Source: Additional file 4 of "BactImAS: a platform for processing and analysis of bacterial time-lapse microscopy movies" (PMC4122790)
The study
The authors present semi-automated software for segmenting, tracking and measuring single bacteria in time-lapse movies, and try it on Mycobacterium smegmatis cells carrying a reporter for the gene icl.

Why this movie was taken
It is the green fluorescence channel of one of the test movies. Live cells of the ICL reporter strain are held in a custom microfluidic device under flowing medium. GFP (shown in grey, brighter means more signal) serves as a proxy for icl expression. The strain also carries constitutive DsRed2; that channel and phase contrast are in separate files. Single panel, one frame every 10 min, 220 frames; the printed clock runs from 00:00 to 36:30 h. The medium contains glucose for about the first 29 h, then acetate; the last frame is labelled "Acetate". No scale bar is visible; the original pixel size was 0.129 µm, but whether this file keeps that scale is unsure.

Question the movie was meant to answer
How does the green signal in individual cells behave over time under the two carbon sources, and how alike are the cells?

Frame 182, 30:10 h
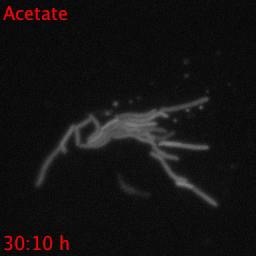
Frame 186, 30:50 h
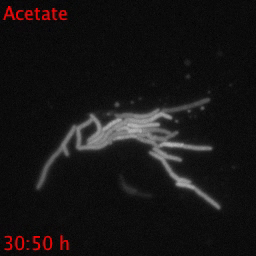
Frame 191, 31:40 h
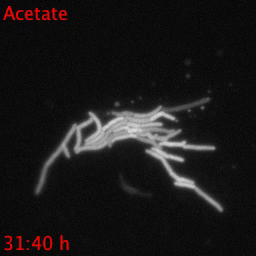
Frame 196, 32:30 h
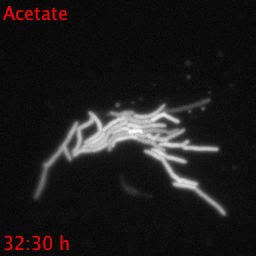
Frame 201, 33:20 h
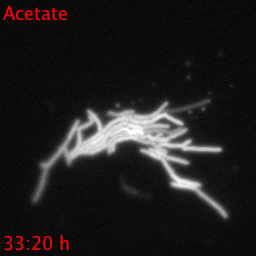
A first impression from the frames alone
A cell stops elongating at the acetate switch, holds icl low for hours, then only its outer half induces late. Seen: most resolvable relatives brighten several-fold after about 29:20. This stretch gains only modestly, its tip stops at about 29:30, and it stays dim beside bright neighbours for over four hours. From about 35:20 its outer half brightens across a sharp step from the inner half, and the tip edges outward. The earlier notes report that its DsRed2 in the companion channel kept rising, so death or a general halt in protein synthesis is unlikely. Known: cells need isocitrate lyase to grow on acetate alone, so low icl and arrest together are metabolically coherent. Inference: this is a slow adapter, with two sisters resolving the delay at different times. The movie cannot tell whether low icl causes the arrest or follows from it. A dot lies near the tip, so a physical obstacle to extension is a weaker alternative, but it would not explain the low reporter.

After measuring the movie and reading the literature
Two sister bacteria stall when their food changes
When food was switched from glucose to acetate, one pair of sister mycobacteria at the edge of a colony stopped growing for about five hours while three other outer arms carried on, and the outer sister then resumed slow growth within about half an hour of its acetate-gene signal rising.

Cause cannot be tested here: there is one sister pair, one colony, and no rescue or viability test.

When the medium changed from glucose to acetate, one outer arm stopped growing. Its tip had advanced at 0.90 px per frame, stopped at frame 178.3 (95% 177.8-178.8), about four frames after the acetate label, and restarted at 209.3 (208.0-210.8) at 0.18 px per frame. Phase contrast agrees. Three of three other outer arms kept advancing, so this is neither drift nor a colony-wide pause.

The arm is two sisters. The authors' segmentation shows two outlines before the label, and neither divides again. The outer sister's GFP rises about 1.6-fold by frame 184, is flat in 187-208, then climbs steadily. Late on, a sharp step separates the sisters where the authors drew their boundary at frame 216. Both sides are read in one frame, so focus and display scaling cannot make it. The inner sister may also rise at the end, but glare spoils that measurement, so 'only the outer half' is not secure.

At the stop, measured the same way on every arm, the target's GFP was at or above all three growing arms (42 against 38, 26 and 21). It fell below all three only by frame 185. The left arm kept growing with GFP close to the target's as late as frame 190. This weighs against low icl starting the arrest, though reporter maturation blurs timing and onset in the controls could not be dated.

At exit the evidence leans the other way. GFP begins to rise at 207.0 (206.2-208.0), about two frames before the tip restarts. The intervals just touch. That is what icl-enabled escape would predict, but it is one event with about 2 px of regrowth. The first reader's use of rising DsRed2 to exclude a general synthesis halt is not safe: a slow-folding DsRed variant accumulates in arrested bacteria, and the channel saturates. Its delayed, linear rise is not decisive either way.

Best explanation: a nutrient-shift lag shared by the two sisters, about 75% likely. Obstruction is unlikely, with no contact in phase.

The paper already plots this: in Fig 5A one sister pair stays blue, constant in width and undivided, with one branch brightening only near the end; matching it to this arm is inference. Its text notes heterogeneity between siblings only in general. The nearest known work, in E. coli, already shows sister-correlated lags with linked reporter and growth recovery (PMC3640066) and growth splitting after glucose-to-acetate shifts (PMC4299493). What remains is one timed mycobacterial example of a known kind.

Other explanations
1. Physical obstruction or adhesion, about 8%. For: beads lie beside the arm. Against: the tip had grown past similar beads, phase shows no contact with the dot ahead, the stop coincides with the switch, and it would not explain poor induction.
2. Local delivery or edge effect, about 5%. Against: 3 of 3 other outer arms grew, and an adjacent neighbour induced strongly.
3. Damage or near-death with recovery, about 10%. For: GFP stops rising during the plateau. Against: regrowth, late GFP rise, intact phase outline. Rising DsRed2 does NOT exclude a general synthesis halt: a slow-folding DsRed variant accumulates in arrested bacteria through folding without dilution. No synthesis test exists here. The DsRed2 rise began only after a near-flat spell (f178-184) and was then roughly linear, which does not look like maturation alone and partly favours the first reader; the saturation prevents a decision.
4. Artefact (focus, scaling, overlap), under 2%. The within-frame step, constant background of 12, and three agreeing channels speak against it.
5. Ordinary mycobacterial new-pole lag (PMC6978421), under 3%: here the outward tip that had been extending stopped.

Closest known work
Nearest: PMC3640066 (opened in passages): E. coli glucose-to-lactose; single cells stop, lag widely, about 5% fail to resume; growth recovery correlates with reporter recovery (r2=0.85) and sister lags correlate (r2=0.52). Same: arrest, delayed reporter, linked recovery, sisters alike. Different: organism, pathway, and arrest being the majority behaviour.
PMC4299493 (opened in passages): E. coli glucose to acetate and other gluconeogenic carbon gives growing and viable non-growing cells. Same kind of shift; differs in organism and in non-growers resuming on glycolytic carbon.
PMC7738171 (opened in passages): lags set by pre-shift lac expression; here the target's GFP at the stop was not lower.
PMC7886694 (opened in passages): icl needed by M. smegmatis on short-chain fatty acids; bulk.
PMC6978421 (opened in passages): new-pole lag. PMC8291646 (opened in passages): DsRed variant accumulating on arrest. PMC8534289 (abstract only): E. coli glucose to xylose.
Left as new: one mycobacterial example with its timing. No mycobacterial single-cell glucose-to-acetate lag paper appeared in seven topic searches of open titles and abstracts.

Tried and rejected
Focus flicker (within-frame step survives); duplicate frames (none); display rescaling (constant background); overlapping neighbour (none seen in phase or DsRed2); colony-wide pause (3 of 3 arms do not pause).
Measurements against my reading or failed: my first entry comparison used different GFP measures for target and controls, so I repeated it with one measure; it held at f178, but at f181-184 the target lies inside the control range, so the deficit is dated to f185, not f182. GFP onset dates in controls are too loose to order events. Exit is not clearly simultaneous: GFP appears about 2 frames earlier. Inner-sister background subtraction failed after about f205 (glare). Lower non-growing cell usable as GFP control only to about f200. Projection tip tracks before f158 were scrambled and not used. DsRed2 as proof of ongoing synthesis rejected.

